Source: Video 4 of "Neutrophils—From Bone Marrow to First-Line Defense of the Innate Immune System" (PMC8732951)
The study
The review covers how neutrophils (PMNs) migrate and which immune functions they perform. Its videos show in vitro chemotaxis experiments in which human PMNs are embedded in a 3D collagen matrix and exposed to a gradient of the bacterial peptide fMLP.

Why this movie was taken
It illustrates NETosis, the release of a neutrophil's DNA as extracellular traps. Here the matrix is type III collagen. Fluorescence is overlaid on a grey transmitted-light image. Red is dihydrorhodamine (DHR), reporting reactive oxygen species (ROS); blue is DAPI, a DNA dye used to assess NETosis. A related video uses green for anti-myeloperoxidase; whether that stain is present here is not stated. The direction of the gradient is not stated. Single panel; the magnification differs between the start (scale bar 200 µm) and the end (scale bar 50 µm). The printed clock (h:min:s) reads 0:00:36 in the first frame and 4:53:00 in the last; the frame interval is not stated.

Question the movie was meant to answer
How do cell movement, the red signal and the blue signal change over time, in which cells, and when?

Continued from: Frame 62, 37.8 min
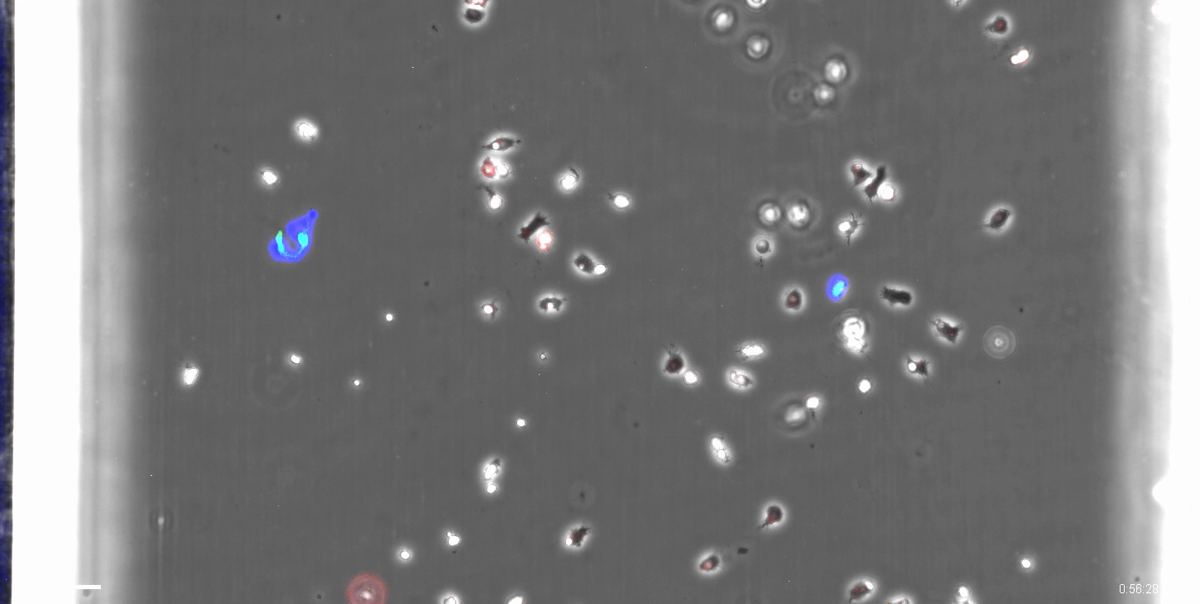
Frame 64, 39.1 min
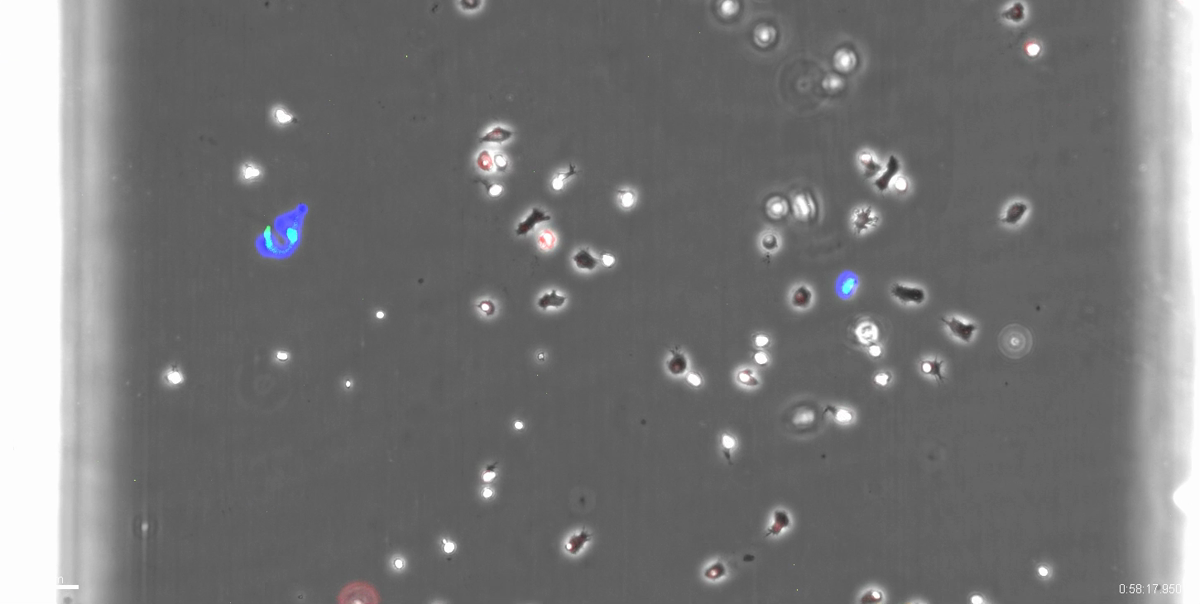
The neutrophils remain in a motile, reshaping state at about 58 min on the printed clock. Below the central-right cluster, one compact cell parts from its out-of-focus neighbour and travels roughly 20 µm, mostly late in the interval, leaving a phase-dark process behind it, probably a stretching uropod. Further down, an elongated cell contracts into a compact body with a thin tail, having moved only about 10 µm. Beside the cluster, a spiky cell instead rounds up with protrusions all around it, suggesting actin-driven probing without a dominant front. One elongated bright body resolves into two beads. Mature neutrophils do not divide, so overlapping cells separating is likelier, though one constricted cell is possible.

The rounded neighbour of the other spiky cell shows a clearer DHR rim as its bright core dims, again consistent with unmasking. Both cells near the elongated DAPI-positive object drift slightly away, so any pull by this DNA remains unsupported. No new DAPI-positive cell appears, and neither existing object expands beyond the zoom.

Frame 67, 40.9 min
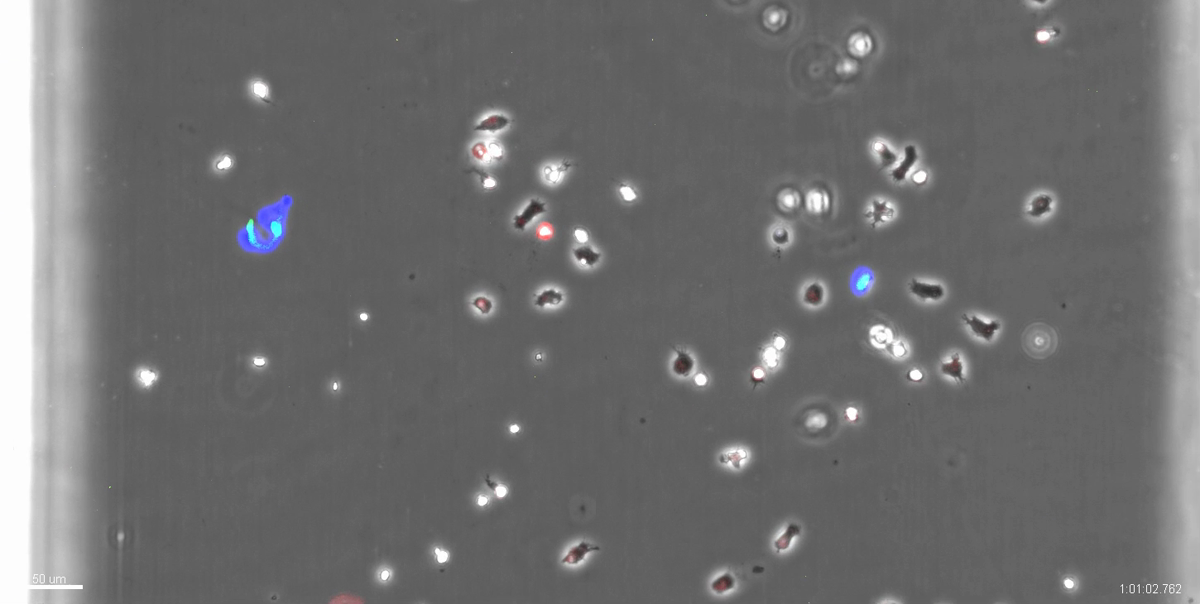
The neutrophils pass one hour on the printed clock still crawling and cycling shape. The runner that had stopped against a phase-dark neighbour now slides around it, covering about 30 µm relative to that cell in under three minutes, fastest midway. The contact was therefore a brief obstacle rather than a lasting attachment. One cell flanking the elongated DAPI-positive object moves roughly 15 µm away, again arguing against attraction.

Below the central-right DAPI-positive cell, two compact cells spread in succession, each for about one frame, then compact. Their DHR signal shows when flat and becomes obscured when phase-bright, supporting optical masking. The adjacent spiky cell loses its bright bulge early and keeps clear DHR. In the cluster nearer the elongated object, however, a rounded cell tightens late into a small bright body with stronger DHR. Contraction could concentrate the existing dye, though new ROS is possible, so masking is not universal.

It gains no detectable DAPI signal, and neither existing DAPI-positive object expands beyond the zoom.

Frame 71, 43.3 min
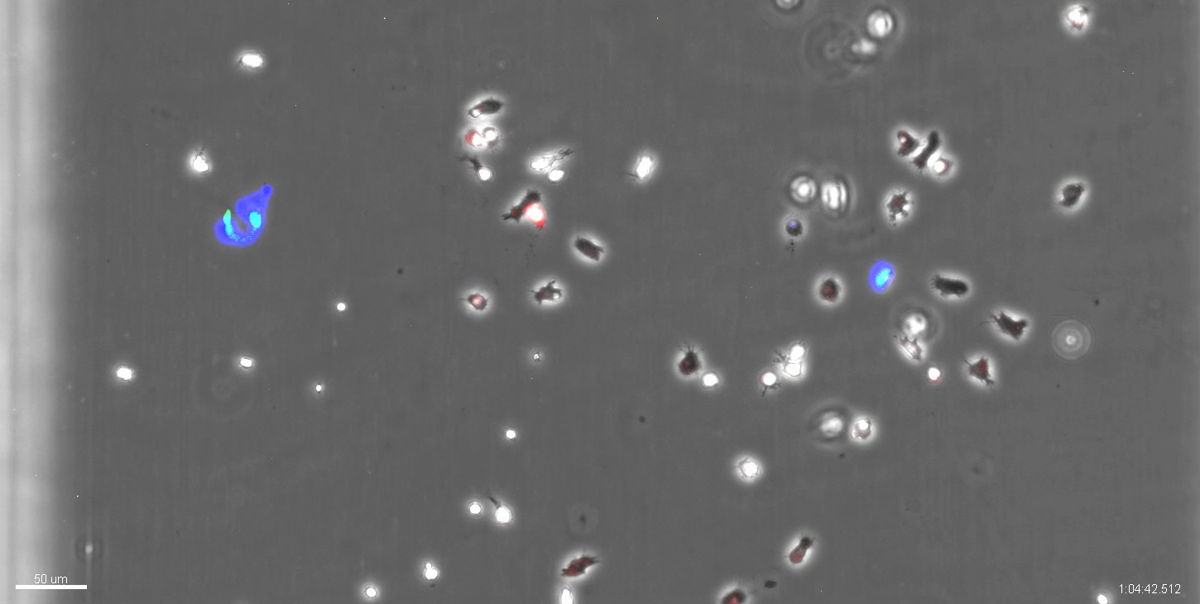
Membrane failure now becomes detectable in a further neutrophil, the first new DAPI gain since the first half hour. It is the small cell just below two out-of-focus neighbours in the right-hand group that crawled and spread until 0:50 on the clock, rounded up at 0:51 and then paled. It shows no clear DAPI signal at 1:01; a faint signal emerges at 1:02–1:03 and strengthens by 1:04:42. Rounding, loss of refractility and DNA staining thus follow one another over about 12 minutes, fitting dye entering through an increasingly leaky membrane. The signal stays within the cell, so this is not a released NET, and necrosis or late apoptosis remains possible. At most a trace of DHR signal preceded it, so a strong burst is unsupported. The cell that recently gained DHR instead broadens against its dark neighbour, still without detectable DAPI.

Some other neutrophils remain motile. The runner leaves its phase-dark neighbour and travels roughly 40 µm in under four minutes, reaching a spiky cell. Two DHR-positive cells in the lower right become rounder and brighter while DHR is obscured, again fitting optical masking. The two older DAPI-positive objects do not expand.

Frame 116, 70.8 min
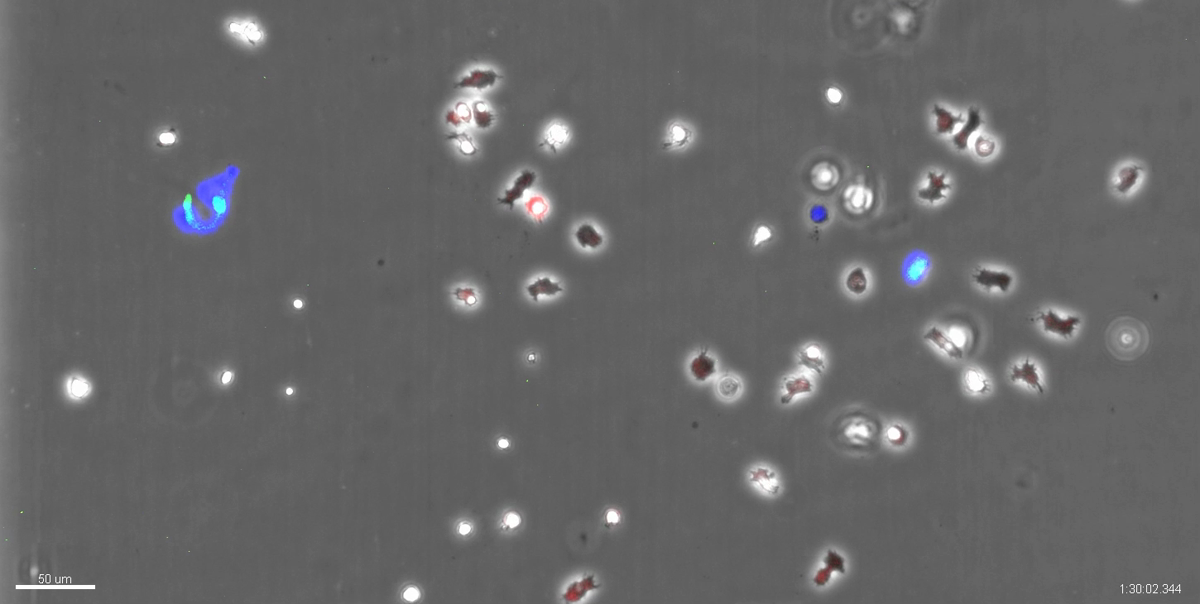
The neutrophils have nearly stopped travelling, well before most of them fail. From about 1:06 to 1:30 on the clock only about one cell in twenty around the clusters moves more than 12 µm in 8 min, although many still reshape. DHR-positive area meanwhile grows by roughly three-quarters to about 1:26, suggesting accumulating ROS product alongside optical unmasking. In related work, ROS likewise peak by the time migration stops (PMC7448108).

Two cells are the exceptions. One leaves its spiky neighbour, brushes past an isolated cell at about 1:13 and runs on to the right-hand group, about 180 µm in all; another leaves the lower cluster and covers roughly 70 µm on a different heading.

The small cell that had begun taking up DAPI brightens steadily but remains compact and rounded, under 10 µm across and without visible DHR. Dye filling a still-confined nucleus fits necrosis or late apoptosis better than a spreading NET. The strongly DHR-positive rounded cell now shows a rim around a pale centre, still DAPI-negative.

The third label, possibly anti-myeloperoxidase, persists over DAPI in both older objects. In the U-shaped one it is now strongest along the arms, and one arm tip shows little DAPI. Neither object expands.

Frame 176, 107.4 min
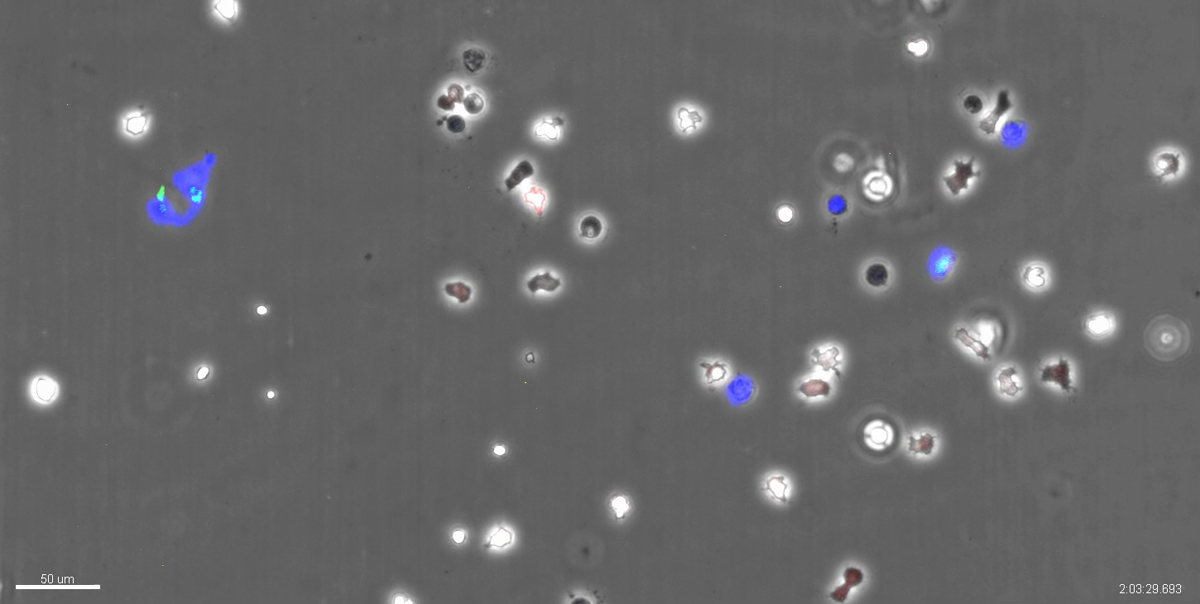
With travel almost over, the neutrophils enter a wave of membrane failure. Two pale, rounded cells gain DAPI in turn: one beside a spiky DHR-positive neighbour from about 1:34 on the clock, then the rounded cell of the upper right trio from about 1:40. In each the DAPI footprint widens from about 9 to 14–15 µm over 10–13 min, until it fills most of the cell outline. In other work, chromatin in NETosis swells within minutes to fill the rounded cell before the membrane ruptures (PMC6138659), so these two fit NETosis short of release, though necrosis is possible.

A third cell behaves differently: spread with DHR at 1:30, it rounds and pales by 1:35, becomes a smooth phase-dark disc by 1:41, and shows faint, compact DAPI only around 2:03. Several cells in both clusters reach similar dark discs late. Across the field DHR signal falls by about two-thirds between 1:37 and 2:05, in spread cells as well as rounding ones, so leakage or bleaching of rhodamine probably adds to masking.

The strongest DHR cell becomes ragged and dimmer yet stays DAPI-negative, so high DHR does not predict early permeabilisation. The long-distance runner still covers about 40 µm, turning back near its upper limit; the other runner barely advances. No DNA visibly spreads beyond a cell.

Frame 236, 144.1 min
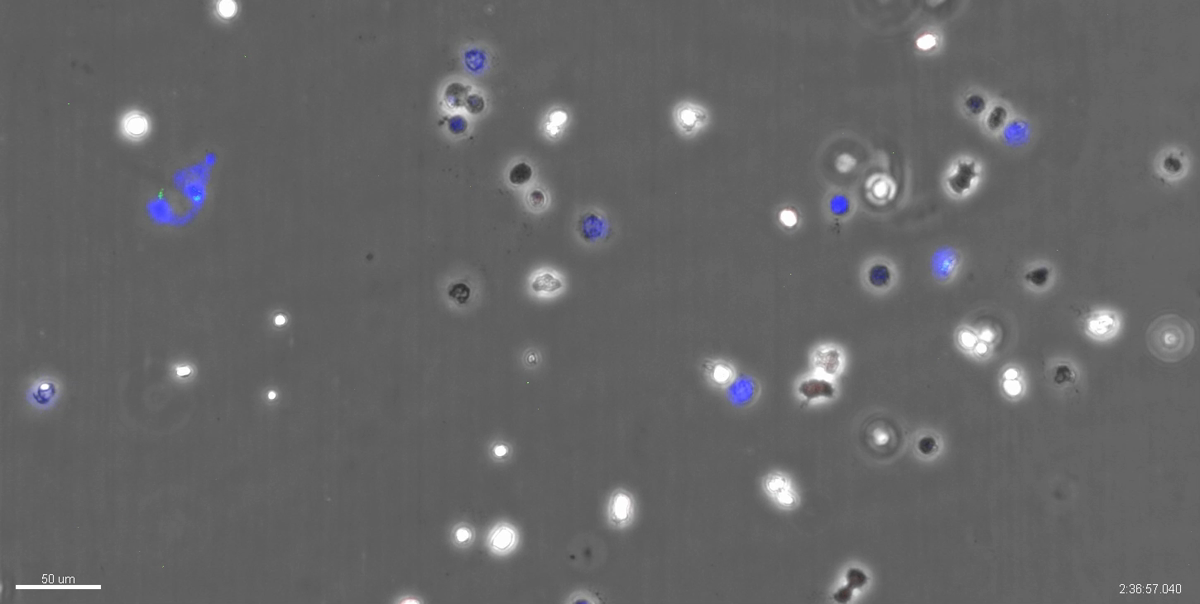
Neutrophils have stopped travelling and more are failing in place, with loss of phase contrast usually preceding DNA staining. One isolated cell opposite the right-hand group stays round and bright until about 2:14 on the clock, darkens by 2:20 and is DAPI-positive by 2:25, as if leaking cytoplasm before its DNA stains. A dark disc in the cluster nearer the U-shaped object, formed by about 2:05, loses its even darkness by 2:24, begins to stain at 2:26 and fills with DAPI by 2:36, slightly wider than the disc it replaces. The topmost cell there stains by 2:09.

Two spread, DHR-positive cells on the right lose visible DHR as they round, then turn dark, one by 2:20 and the other by 2:37, both without DAPI. The strongest DHR cell shrinks to a pale, DAPI-negative remnant by 2:25, so high DHR still does not predict DNA exposure.

Other cells pinch into phase-bright beads, suggesting apoptosis-like blebbing. DAPI otherwise remains within cell outlines: the cells it fills quickly could hold swollen NETotic chromatin or be necrotic, but none has visibly released a NET.

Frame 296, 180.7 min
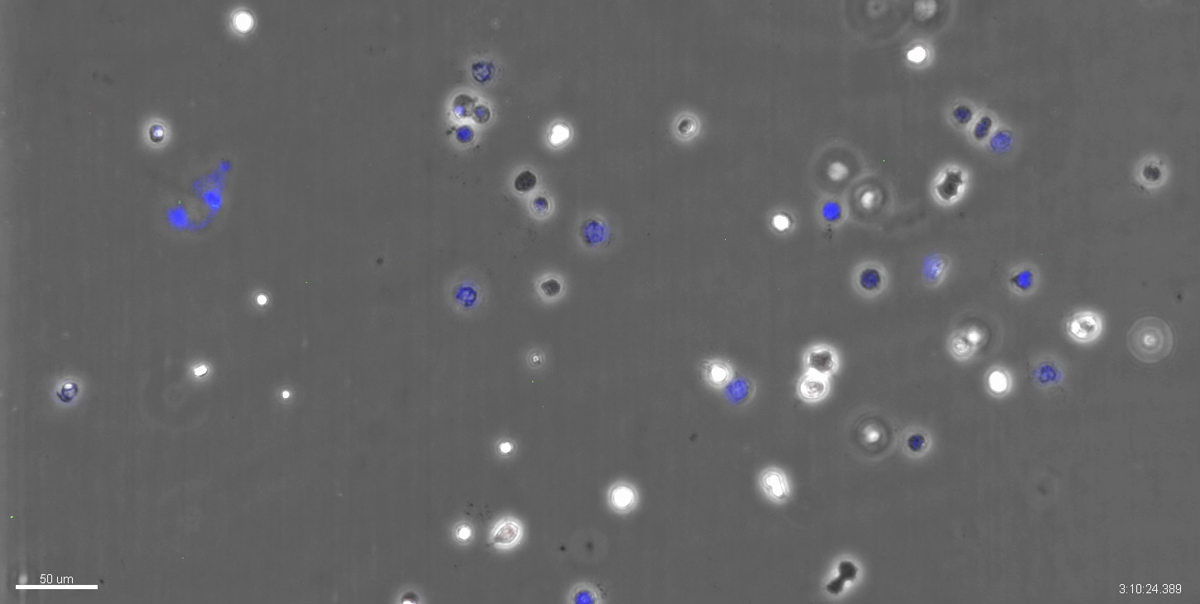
The neutrophils are now dying almost entirely in place, and cells that had already darkened take up DAPI in quick succession. By 2:42 on the clock, three DHR-faint or DHR-negative dark cells stain: a triangular and a ragged one on the right, and an isolated one beyond the left-hand clusters. The middle cell of the upper right trio follows by about 2:48. In the triangular cell DAPI stays to one side, and in two others it keeps a lobed or patchy pattern, fitting permeabilised necrotic or late apoptotic nuclei better than fully decondensed chromatin.

The small remnant, probably the once strongest DHR cell, also gains DAPI around 2:48, so its DNA staining was delayed, not prevented. Near the U-shaped object, a bright cell darkens by 2:48 and stains by about 2:59.

Two beads rejoin into one round body, weakening my apoptotic-blebbing reading. Several older DAPI signals dim, perhaps by bleaching or DNA loss; none spreads as a NET.

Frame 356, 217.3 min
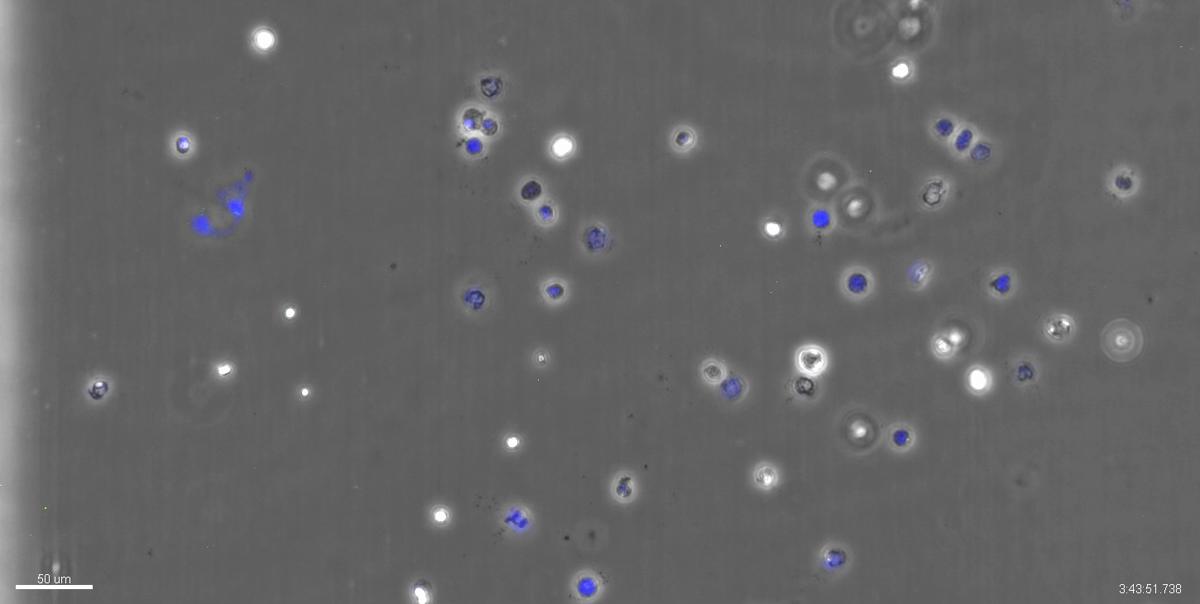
The neutrophils continue dying in place, and the newest deaths keep clumped or lobed nuclei rather than fully unfolded chromatin. A bright cell in the lower centre, flattened with a trace of DHR at the start, rounds up, darkens at 3:20 on the clock and shows clumped DAPI by 3:22, so dye reached its DNA within about two minutes of lost phase contrast. Near the bottom, a two-bodied cell first rounds up, darkens at 3:32 and begins to stain by 3:35. These shapes favour necrosis or late apoptosis, probably with failing membranes and leaking cytoplasm, over classical NETosis.

The delay still varies. A neighbour in the lower centre, already pale and lobed by 3:16, shows at most faint DAPI by the end. On the right, several bright cells collapse or darken without clear DAPI, including one of a touching pair that darkens only by 3:44. DHR is otherwise absent from these deaths, and no sustained crawling remains.

The U-shaped object dims without spreading, and only a trace of its third label is left on one arm. Several cells that had filled quickly with DAPI dim too, while the compact, slowly stained dark discs keep brightening under the same illumination. Bleaching alone should not be so selective; loss of loosened DNA could be.

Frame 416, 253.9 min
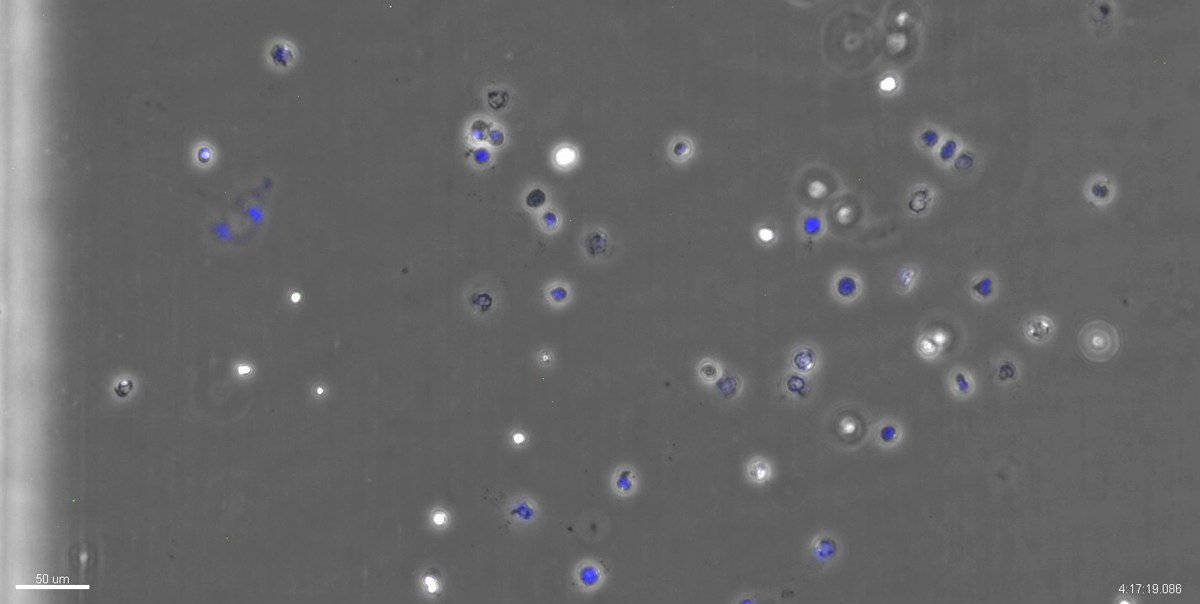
The neutrophils keep dying in place, with refractile cytoplasm lost before DNA staining becomes clear. The cell nearest the top of the left side stays round and phase-bright until about 3:55 on the clock, darkens at 3:56 and shows clumped DAPI from about 4:00. On the right, another cell collapses to a pale, two-lobed body by 3:55 but stains clearly only over the following 10–20 minutes. The touching pair also becomes DAPI-positive, the lower cell slightly ahead. These partial, lobed patterns fit failing membranes around nuclei that still hold their shape, so late apoptosis or necrosis remains likelier than NET release.

The lower-centre cell that was pale by 3:16 now stains more strongly, so its DNA access was slow, building over most of an hour. Other rounded cells stay bright and DAPI-negative. No DHR signal appears, arguing against a late burst in these cells.

The U-shaped object and most cells that had filled quickly with DAPI continue fading without spreading, whereas compact, slowly stained nuclei barely dim. That selectivity favours dispersal or digestion of loosened DNA over bleaching alone.

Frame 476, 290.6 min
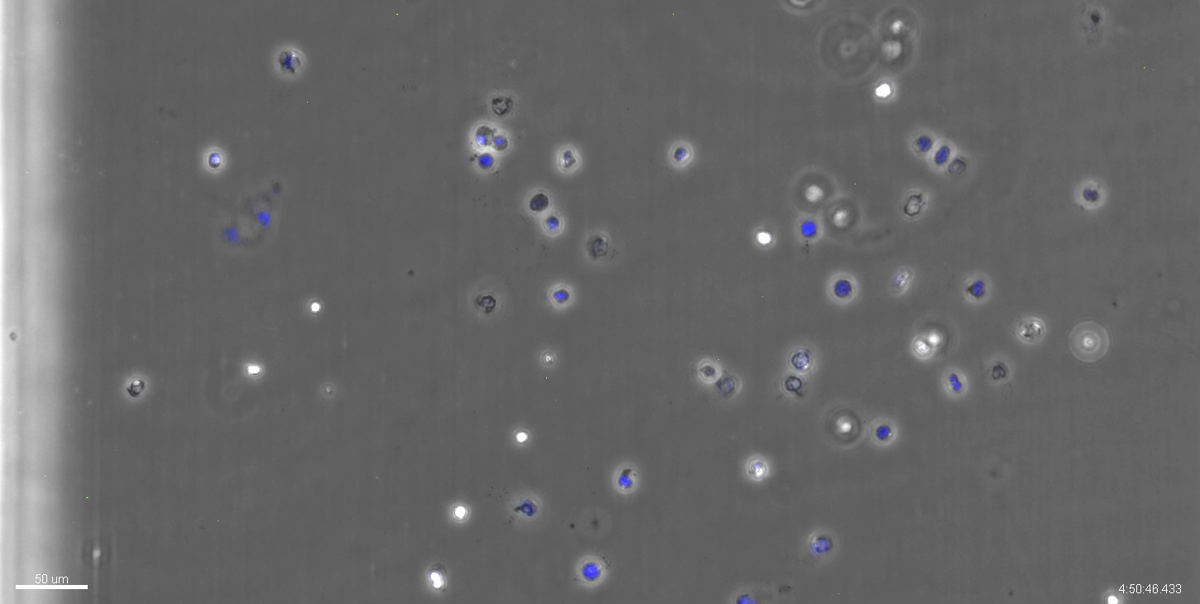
The neutrophil population has nearly settled into its end state, with late failures still trickling in. The large phase-bright cell beside the upper left-hand cluster stays round until about 4:23 on the clock and collapses to a pale, lobed body by 4:28. It shows at most faint DAPI by 4:51, so lost refractility again precedes clear DNA staining, probably as cytoplasm leaks or condenses before dye reaches the nucleus. A much smaller bright body nearer the wall fades to a speck by 4:23 without DAPI, suggesting a cell fragment or shrunken cell emptying.

Two compact, DAPI-negative bodies shift only about 10 µm against their neighbours, one wandering back and forth. This could be residual motility or passive drift, but not directed migration.

No DHR signal returns, and DAPI stays within existing outlines, the U-shaped object still fading. Delayed permeabilisation with confined nuclei therefore fits most late deaths better than NET release, although the earlier disc-filling cells could be incomplete NETosis.

